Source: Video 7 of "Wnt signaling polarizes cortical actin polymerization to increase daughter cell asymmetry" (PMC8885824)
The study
The authors film Q neuroblasts dividing in living, anaesthetised first-stage (L1) C. elegans larvae. They ask how the Q.p neuroblast produces two daughter cells with different fates, and test what the actin cytoskeleton and Wnt signalling do in this division.

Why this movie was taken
It is one of a set following actin regulators in Q.p during division. The cell is QR.p, the Q.p neuroblast on the right side of the animal; no mutation or treatment is named for this movie. Green is GFP::WVE-1 from a knock-in, a subunit of the WAVE complex, which promotes actin nucleation by Arp2/3. Magenta is not explained in the video caption; in the matching figure it is mCherry on the plasma membrane and on histone (chromosomes). Other cells can also appear in the field. Single panel, spinning disk confocal, one frame every 30 s; the printed clock runs from 0.0 to 9.5 min. No scale bar is seen in the two frames checked, and the direction of the body axis is not stated.

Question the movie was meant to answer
Where is WVE-1 in the cell as it divides, and does its distribution change over time?

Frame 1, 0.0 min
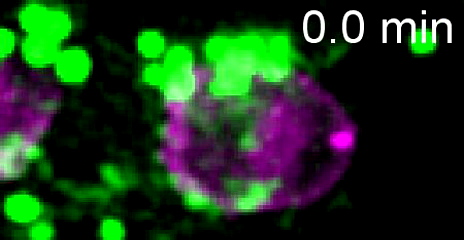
The cell is QR.p, a migratory neuroblast in the L1 larva. From lineage work, Q.p divides unequally: its larger anterior daughter, Q.pa, survives to make two neurons, while the smaller posterior daughter, Q.pp, dies by apoptosis; this size difference has been reported to depend on the spindle (PMC11125515). WVE-1 belongs to the WAVE complex, which, when activated by Rac at the membrane, switches on Arp2/3 to build branched actin. The movie asks whether this nucleator becomes concentrated on one side of the cortex during division, where it could bias daughter size or fate.

QR.p is now compact and rounded, without an obvious leading protrusion, and has no cleavage furrow. A broad mCherry band crosses its interior, somewhat nearer one end; this is probably condensed chromosomes near metaphase, though membrane signal above or below the focal plane could contribute. WVE-1 already looks uneven, with patches along the lower cortex and little at the end bearing a bright mCherry spot, whose identity is unclear. The saturated round bodies outside the cell are probably autofluorescent granules, and those overlapping its upper edge hide any cortical WVE-1 there. Part of another mCherry-labelled cell lies nearby. In labelled movies of the same study the cell in this position is QR.a or its daughter QR.ap, which lies on the Q.pa side of QR.p, so the neighbour-facing end is probably anterior, although nothing in this movie marks the axis.

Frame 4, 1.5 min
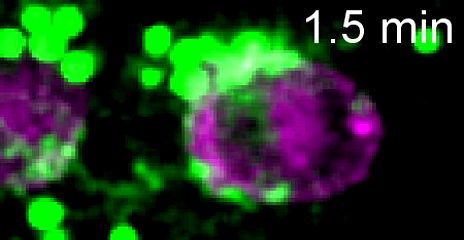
QR.p is still in mitosis before chromosome separation: over these 90 s the broad mCherry band stays single and no furrow pinches the cortex. It sits slightly past mid-cell, toward the end with the bright mCherry spot, as expected if this is a metaphase plate held off-centre. That end faces away from the neighbour, so it is probably posterior and would form the smaller Q.pp daughter, but so small an offset leaves this provisional.

WVE-1 keeps its uneven distribution. Patches persist along the lower cortex and curve onto the end opposite the spot, though individual patches change shape between frames, suggesting local turnover or movement through the focal plane. This puts WAVE where it could promote Arp2/3-driven branching on one side before cytokinesis, but WVE-1 does not show whether the complex is active. A faint WVE-1 patch beside the bright spot appears only at 1.5 min, too briefly to call recruitment. The granules still obscure the upper cortex, and the shift shared with the neighbouring cell suggests specimen drift rather than migration.

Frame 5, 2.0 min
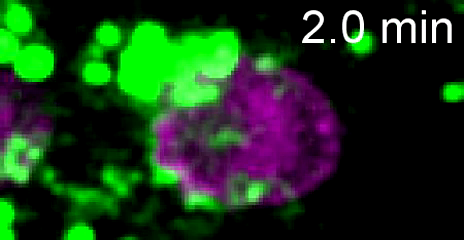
QR.p is still in mitosis with its chromosomes unseparated: the mCherry signal remains one broad mass across the interior, though more diffuse than before, and no furrow indents the cortex. The mass is still closer to the end that bore the bright mCherry spot. That spot has faded sharply in 30 s, probably because it left the focal plane, so it is a poor marker of a pole.

WVE-1 keeps its bias. Patches persist along the lower cortex and around the end opposite the spot, while the rounded spot end stays nearly bare. The granules now cover less of the upper edge, and the exposed cortex there carries only a small WVE-1 patch. A brighter internal patch now lies on the WVE-1-rich side of the chromosomes. It could be a cytoplasmic or endomembrane pool, or cortex above or below the plane, so one frame does not establish inward movement.

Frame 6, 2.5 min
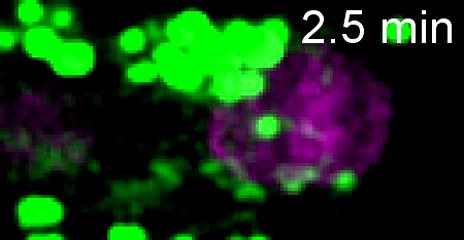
QR.p remains in mitosis with its chromosomes apparently unseparated: the mCherry signal is still one irregular band, slightly off-centre toward the WVE-1-poor end, and no furrow has started. The cell, granules and neighbouring cell all move together by nearly a third of a cell length, so the animal shifted and QR.p did not migrate.

WVE-1 looks weaker around the end opposite the chromosomes, while patches remain along the lower cortex, including a compact spot farther toward the WVE-1-poor end. This could mean WAVE is redistributing, but the neighbouring cell's WVE-1 fades over the same 30 s, so a change in focal plane is the simpler explanation. The internal patch noted at 2.0 min is now a round, saturated spot much like the granules outside, making an overlying autofluorescent granule at least as likely as a WVE-1 pool. The earlier bias is therefore less clear here, though not reversed.

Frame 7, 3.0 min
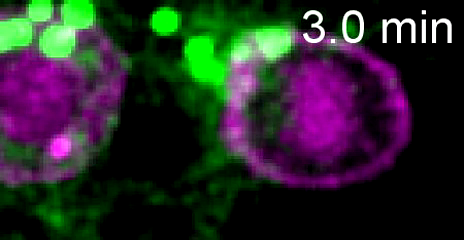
QR.p is still in mitosis before anaphase, with WVE-1 biased toward one half of the cell. A deeper or shallower focal plane now cuts cleanly through it, so the sharp mCherry membrane outline was revealed rather than formed. The chromosomes remain a single broad mass, with no furrow. This mass lies close to mid-cell, which weakens my earlier reading of an off-centre plate; any asymmetry in spindle position may only appear in anaphase.

WVE-1 overlaps the membrane at the end facing the neighbouring cell and is faintly visible in the cytoplasm there, while the opposite end is nearly bare. That supports the earlier end-to-end bias, although WVE-1 in adjoining tissue could add to the edge signal. The lower cortex now carries little WVE-1, so its earlier patches may have belonged to another plane or to underlying tissue. The round internal spot is gone, which favours a granule.

The neighbour has a rounded mCherry-labelled nucleus, probably in interphase, and WVE-1 in scattered patches.

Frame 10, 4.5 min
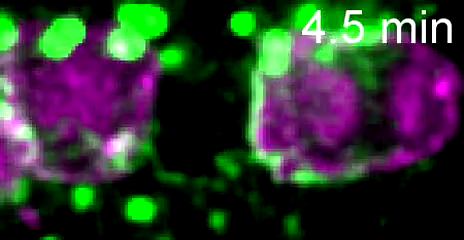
QR.p has entered anaphase, and its division is set up off-centre. The chromosomes looked like a compact plate at 3.5 min, were irregular at 4.0 and lay in two separate masses by 4.5, so separation began by then; the 4.0 shape alone is weak evidence, because a doubled membrane outline at 3.5 shows that the animal was moving as it was imaged. The cell is about a tenth longer than at 3.0 min. One chromosome mass is pressed close to the WVE-1-poor end and the other sits well inside the opposite half, so the gap between them lies nearer the WVE-1-poor end, about three-fifths of the way along the cell. The plate near mid-cell at 3.0 min has therefore given way to an off-centre division. No clear furrow is visible yet.

WVE-1 now forms a near-continuous band around the neighbour-facing end and along the adjoining lower cortex, fading near the chromosome gap. It lies at or just outside the membrane, and a fine WVE-1 line runs on beyond QR.p's lower corner toward the neighbour, so adjoining tissue probably adds to it. WAVE thus appears concentrated on the likely larger daughter, presumably Q.pa, where Arp2/3-built actin could help enlarge that side. The granules contribute to the brightening on the upper side, and focal changes may also add to it.

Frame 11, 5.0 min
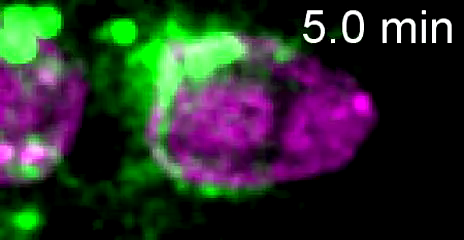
QR.p is still in anaphase or early telophase, and its two ends now look different: its WVE-1-poor end has tapered while its WVE-1-rich end stays broad. The cell is nearly a fifth longer than at 3.0 min; growth over the last 30 s cannot be judged, because it reached the edge of the field at 4.5. Two mCherry masses remain, with the dark gap between them still nearer the tapered end, as expected if that end becomes the smaller daughter. Beside the gap the cell is up to a tenth narrower than at 4.5, which may be the first inward movement of the cortex, but there is no notch. The gap looks narrower and the mass at the tapered end diffuse; the outline is doubled around the neighbour-facing end, so movement during imaging probably blurs both.

WVE-1 still lines the neighbour-facing end and lower cortex, fading near the gap and leaving the tapered end almost bare, so the bias has persisted into chromosome segregation. The much brighter upper corner is weak evidence for recruitment: its signal extends outside the cell, and granules lay there before. The bright mCherry spot is again at the WVE-1-poor tip, but in other QR.p cells of this study similar spots lie on the neighbour-facing side, so it does not mark a pole.

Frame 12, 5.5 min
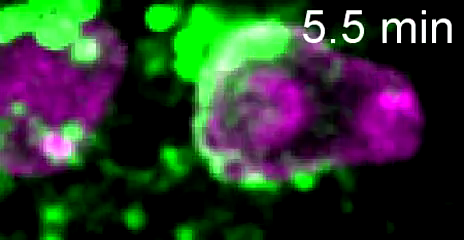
QR.p has moved further through chromosome segregation, is probably in late anaphase or early telophase, and is starting to furrow. The chromosome masses are separated by a wide, clear gap, although the cell is no longer than it was at 5.0 min. The gap lies beyond mid-cell, toward the WVE-1-poor end, and there the cell is now about a fifth narrower than at 4.5 min, with both sides drawn in; this is probably early ring constriction at a plane set for unequal daughters. No sharp notch has formed. The narrower gap at 5.0 min was probably blur. The small end is now blunt, so its earlier taper also partly reflected focus or movement.

WVE-1 now traces a thicker, more continuous crescent around the neighbour-facing end, lying on or very close to the membrane. Patches along the lower cortex stop near the gap, leaving the small end almost bare. WAVE thus remains with the presumptive Q.pa, where it could promote branched actin. Overlying granules still prevent me from treating the brighter upper corner as recruitment.

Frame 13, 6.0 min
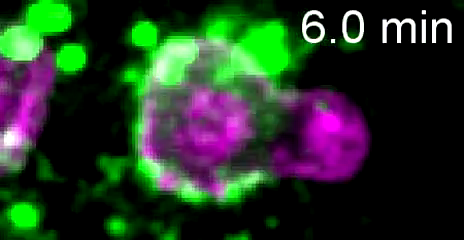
QR.p is in cytokinesis: the narrowing of the last minute has become a distinct off-centre furrow in the gap between the chromosome masses, setting apart a large rounded daughter and a small one with roughly 30% of its area in this plane. The cell lost about a further fifth of its width there in 30 s while overall length barely changed, so it is narrowing at its division plane, presumably through an actomyosin ring, rather than stretching. The indentation is clearest on the upper side, but the lower side narrows too. A broad neck, almost as wide as the small daughter, still joins the halves. The larger chromosome mass looks rounder and mottled, consistent with telophase, though focus could contribute.

WVE-1 now outlines most of the large daughter and stops close to the furrow on both sides, leaving the small daughter almost bare. Granules have shifted off part of the upper edge, where WVE-1 along the membrane could be cortical, but others still overlap it. WAVE is therefore being partitioned mainly into the presumptive Q.pa, where branched actin could support its expansion.

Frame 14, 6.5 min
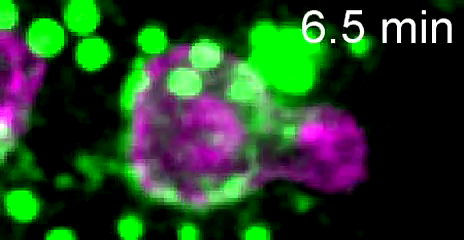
QR.p is completing the shape change of cytokinesis: the furrow now cuts in from both sides, so a neck about a fifth narrower than at 6.0 min links a round large daughter to a small one. The small daughter is slimmer but has not lost area; it still covers about 28% of the large one's area, so there is no sign that cytoplasm is being squeezed across as the ring closes. mCherry-labelled membrane still runs along the neck, so I cannot say the daughters have separated.

WVE-1 remains along the large daughter's lower cortex and neighbour-facing side and now also traces its furrow-facing edge, while the small daughter stays nearly bare. On the neighbour-facing side the WVE-1 line lies just outside the mCherry-labelled membrane, whereas at the furrow-facing edge the two coincide. A sideways shift between channel exposures should displace both, so the far-side line may belong partly to adjoining tissue. WAVE may be spreading onto the new cortex, although glare from the adjacent granule adds signal at the top. A small spot in the neck could be WVE-1 at the division site or another granule. Distinct round granules cover much of the upper membrane, with little WVE-1 between them.

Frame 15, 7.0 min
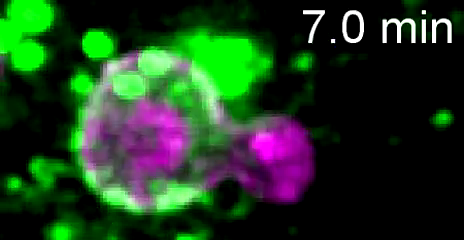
QR.p is still in late cytokinesis: the neck has shortened and narrowed slightly, with a sharper notch on its lower side, bringing the two daughters closer together. Ring constriction would narrow the bridge, and rounding or adhesion may draw the daughters together, though tilt through the focal plane could also shorten it. mCherry-labelled membrane continues along the bridge, so abscission is not shown. The small daughter is no smaller than at 6.5 min, which gives no support to cytoplasm being squeezed out of it.

WVE-1 now follows the large daughter's membrane as a smoother crescent, strongest along the lower cortex and the upper shoulder leading to the furrow. The shoulder signal overlaps curved membrane, so it is probably cortical despite the adjoining granule. At the neck itself WVE-1 is only diffuse, so the furrow-facing line at 6.5 min was probably not cortex closing across it. The neck spot has gone and was not a stable midbody-like pool. The small daughter remains nearly bare, keeping WAVE in presumptive Q.pa.

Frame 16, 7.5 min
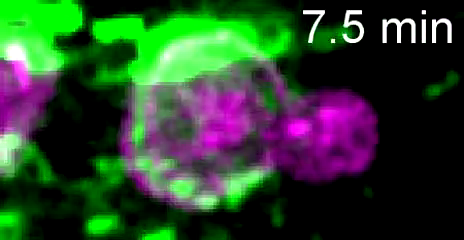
QR.p's daughters now seem to lie directly against each other, with no distinguishable neck, but this is not good evidence that the ring has closed. The large daughter's mCherry-labelled membrane appears as two nested outlines on the neighbour-facing side, so the animal moved during imaging and two positions or planes are superimposed. That would fill in the neck and make both daughters look larger than at 7.0 min; their size ratio is unchanged, which fits blurring better than growth of one daughter. I see no clear membrane partition, so separation is unproven. Chromatin in the large daughter looks more dispersed and mottled, which could be telophase decondensation or the same blur.

WVE-1 remains in the presumptive Q.pa, as patches along the lower cortex and a line on the neighbour-facing side, near the inner of the two outlines, while the small daughter is still nearly bare. The upper shoulder is now mainly mCherry-labelled membrane, so the strong WVE-1 there at 7.0 min was transient or plane-dependent. The intense cap over the large daughter is not evidence of WAVE recruitment: it has a straight edge, extends outside the cell and covers the neighbour too, suggesting bright overlying tissue or an acquisition effect as the animal moved.

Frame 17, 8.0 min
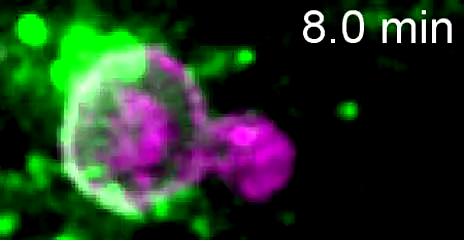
QR.p's large daughter carries WVE-1 as a continuous crescent on the side farthest from its small sister, so WAVE remains concentrated in presumptive Q.pa through late cytokinesis. The band coincides with the mCherry-labelled membrane from the upper shoulder to the lower cortex. It stays distinct beside dark surroundings away from the granules, so this stretch is probably the daughter's own cortex. It looks smoother and stronger than 30 s ago, but the whole specimen has shifted and the neighbour has left the field, so a better focal plane explains this at least as well as new recruitment. The furrow-facing membrane has much less WVE-1, and the small daughter remains nearly bare.

A short mCherry-labelled neck is visible again, about as wide as at 7.0 min, so the direct contact at 7.5 min was blur rather than completed closure; the bridge has not narrowed further in a minute, and abscission is not shown. Both daughters are back near their 7.0 min size, with a small daughter about a quarter of the large one's area. The large daughter's chromatin remains broad and mottled, consistent with telophase.

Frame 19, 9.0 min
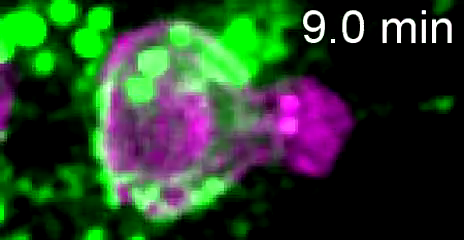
QR.p is still two unequal daughters joined by a short bridge, and this view does not show a real shape change: the large daughter's membrane appears as two parallel outlines, so movement during imaging has superimposed positions. This makes the daughter look about a quarter larger than at 8.0 min and broadens the junction with its sister, so furrow regression is unlikely and abscission remains unproven. Its mottled chromatin fills a broad, rounded area with a fairly smooth edge, as decondensing telophase chromatin would, but overlaid positions could produce the same look, so nuclear rebuilding is not established.

WAVE remains with this presumptive Q.pa. WVE-1 lines its far side and lower cortex, while the small daughter stays nearly bare. The far-side crescent was patchy at 8.5 min, so its strength varies with plane and shows no steady accumulation. Diffuse WVE-1 between the chromatin and the neck is probably cytoplasmic. Round spots inside the large daughter match the granules outside, and granule glare makes the bright upper shoulder hard to interpret.

Two bright mCherry spots lie on the small daughter's neck-facing side, though in this doubled view they may be one spot seen twice. A spot there, rather than at the outer tip, confirms that such spots do not mark a pole.

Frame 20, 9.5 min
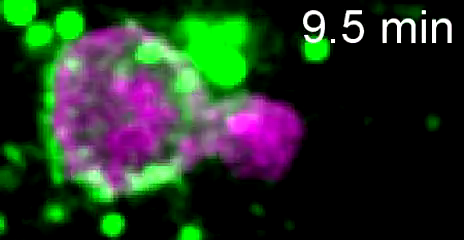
QR.p ends the movie as two unequal daughters, with WAVE still concentrated in the larger one, the presumptive Q.pa. WVE-1 lines its far side, lower cortex and upper shoulder, while the small daughter stays nearly bare. On the far side WVE-1 now lies clearly outside the mCherry-labelled membrane, by about a twentieth of the pair's length, after largely overlapping it at 9.0 min. Along the lower and furrow-facing edges the two stay together, so movement between the channel exposures does not easily explain it; WVE-1 in adjoining tissue is more likely, and that stretch is not securely the daughter's own cortex.

The large daughter's chromatin looks irregular and lacks a smooth rounded edge, leaving nuclear rebuilding unconfirmed. mCherry and diffuse WVE-1 still occupy a short junction with the sister, about as wide as at 7.0 min, so the bridge has stopped narrowing and abscission is not shown. The small daughter still has about 28% of the large one's area, as when the furrow formed.

Across the movie, the WVE-1 bias is present before anaphase, clearest from anaphase onward, and never reverses. That pattern could let branched actin support Q.pa's larger size, but localisation alone tests neither WAVE activity nor causation.

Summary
QR.p divides unequally, setting its cleavage plane off-centre while WVE-1 lies mainly on one side. From 0.0 to 3.0 min its chromatin remained a single mass, and WVE-1 was already uneven, though focus changes blurred the pattern. Two chromosome masses were apart by 4.5 min, with the gap nearer the WVE-1-poor end. The cell narrowed there progressively: slightly at 5.0, by about a fifth at 5.5, with a distinct furrow at 6.0. The neck reached less than half its starting width by 7.0 and then stopped narrowing. The small daughter had about 26-29% of the large one's area from 6.0 to 9.5, so the inequality was set by furrowing and did not measurably grow. Doubled outlines (3.5, 7.5, 9.0) come from movement during imaging, not shape change.

From lineage work, these are presumably Q.pa, which makes neurons, and Q.pp, which dies. The axis is unmarked, but labelled movies of the study place QR.a or QR.ap on the Q.pa side, where the neighbour lies here. WAVE-activated Arp2/3 could expand the large side, but neither actin nor WAVE activity is shown. In the study's wve-1 knockout video QR.p makes nearly equal daughters, which supports a requirement for WAVE. Abscission was not resolved.

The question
Partly. WVE-1 lies mainly along the side that becomes the larger daughter, with some diffuse, probably cytoplasmic signal. The 5.5 and 8.0 min frames show the crescent on the membrane best; the small daughter stays almost bare. The pattern becomes clearer from 4.5 min, and the side never switches. Early bias is suggested by lower-cortex patches at 0.0 and neighbour-facing signal at 3.0. Whether WVE-1 is actively recruited at anaphase is unresolved, because focus, granules and adjoining tissue alter the signal. At 6.5 and 9.5 the far-side line lies outside QR.p's membrane, so part of it may not be QR.p's own. A labelled WSP-1 movie also shows signal on the neighbour-facing side, so this location need not be unique to WAVE.

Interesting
1. WVE-1 on the lower cortex stops near the chromosome gap at 5.5 min, where the cell is starting to narrow. A shared polarity or spindle cue might set both boundaries. Confidence is moderate for the alignment and low for the cause; displacing the spindle while imaging WVE-1 and myosin in three dimensions would test it.

2. The small daughter seems to lack internal as well as cortical WVE-1. WAVE could be retained in its sister, or lost by degradation; a dark display cut-off could also hide a weak pool. Confidence is moderate for depletion and low for mechanism. Photoconvertible WVE-1, normalised to a cytoplasmic marker, could separate these.

3. Bright mCherry spots recur at the small-daughter end (0.0, 5.5) and in that daughter (7.5, 9.5), and the neighbour has one at 3.0. They could be lysosomes, where mCherry resists acid, or membrane aggregates. Unequal inheritance is doubtful, because in other QR.p movies of this study such spots lie on the opposite, neighbour-facing side. Lysosomal markers and tracking through full z-stacks in many divisions would test this.

